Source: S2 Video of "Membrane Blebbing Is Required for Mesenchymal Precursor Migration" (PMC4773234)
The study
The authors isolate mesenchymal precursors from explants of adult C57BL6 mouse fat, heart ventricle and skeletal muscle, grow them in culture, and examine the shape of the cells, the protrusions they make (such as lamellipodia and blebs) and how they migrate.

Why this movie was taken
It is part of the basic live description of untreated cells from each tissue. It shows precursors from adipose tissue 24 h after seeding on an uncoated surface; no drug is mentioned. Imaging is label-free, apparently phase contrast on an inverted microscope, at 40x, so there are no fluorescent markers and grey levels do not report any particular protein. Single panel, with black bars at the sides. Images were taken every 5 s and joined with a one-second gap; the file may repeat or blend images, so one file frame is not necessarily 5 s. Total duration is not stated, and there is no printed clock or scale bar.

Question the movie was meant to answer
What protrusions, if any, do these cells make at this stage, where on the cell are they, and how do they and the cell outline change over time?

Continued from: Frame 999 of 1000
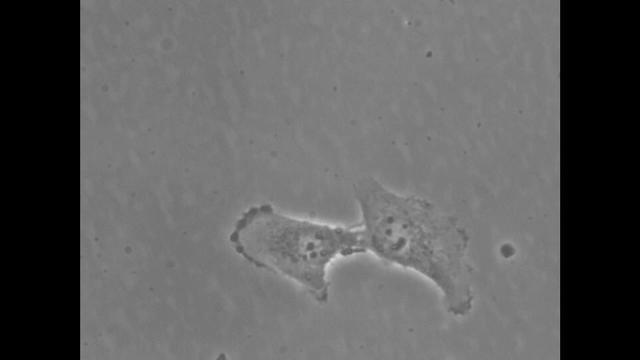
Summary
Two precursors from mouse fat stay attached and joined by a narrow bridge while they reshape their free ends. The file shows 40 images, each held for 25 file frames, so at 5 s per image the movie spans about 3 min 15 s. The left cell's thin fan blebs repeatedly: at least ten times a smooth, round knob appears within about 5 s, then flattens 15 to 25 s after appearing. From other work, pressure inflates membrane that has come loose from the cortex, and a rebuilt, contracting cortex pulls it back (PMC3989058); neither pressure nor cortex is visible here. These cycles are short beside the 1–2 min of retraction quoted for blebs elsewhere (PMC4632591).

Knobs rise and collapse at the tip and on the fan's shoulder (frames 26–251), then on its tip and lower corner (226–501). Large ones are fewer around 501–575, then blebbing resumes and continues to the end (576–1000). The left cell's lower spike broadens from a thin, pale point to a blunt, dark-edged end (about 76–525). The right cell makes longer-lived dark folds, along its arm (about 126–550), outer side and upper margin, while the edge of its blunt lobe flattens (201–400). The fan shows no lasting advance. Once stage drift is removed, the two nuclei part by roughly one-seventh of a nuclear width, too little to call migration.

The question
The movie answers most of it for this pair. Blebs are well supported on the left cell's fan, away from the contact, because several knobs appear suddenly and then retract: on the shoulder (76–250), at the lower corner (301–400) and at the outermost point (676–800). Two can coexist (76–100, 126–175, 876–950), so sites do not strictly alternate. Ruffles are likely on the right cell: its upper-margin line keeps its place for over a minute (about 476–875) and its outer-side line crumples and re-forms (526–825), much slower than the knobs. The arm-tip lobe (526–625) and finely beaded rims remain ambiguous. The fan is flat like a lamellipodium, yet no steady lamellipodial advance is seen there. Outlines change locally while the concave margins hold. One pair over three minutes cannot show how typical this is or how these cells migrate.

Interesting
1. Blebs recur at a few fan sites and spare the concave margins. Membrane-cortex attachment may be weak there, or adhesions may restrict blebbing elsewhere. The recurrence is fairly certain, the cause a guess. Imaging labelled ezrin, F-actin and membrane together, then inhibiting myosin II or ezrin, would test it.

2. The strongest activity lies away from the bridge. The left nucleus and bridge creep toward the fan, the right nucleus moves the other way, and a bright spot in the bridge strengthens from about frame 526, perhaps a gap opening. The cells could be daughters finishing division, or separate cells pulling apart after contact; in other cells, contact can make protrusions collapse (PMC2927909). Contact alone need not suppress blebs: in the muscle movie of this study a cell carries large blebs right beside a strand to its neighbour. I am confident of the slow parting but not of its cause. Imaging from before division, staining the bridge for tubulin and midbody proteins, and comparing single cells would separate them.

3. Two kinds of edge activity with different clocks share this pair: knobs lasting 15 to 25 s on the left fan, and thin folds lasting a minute or more on the right cell. The left spike's dark end also persists, and the spike widens rather than clearly lengthens. Local differences in adhesion or in Rac and Rho activity could set the type, but this is a guess. Imaging paxillin with Rac and Rho sensors would test it.

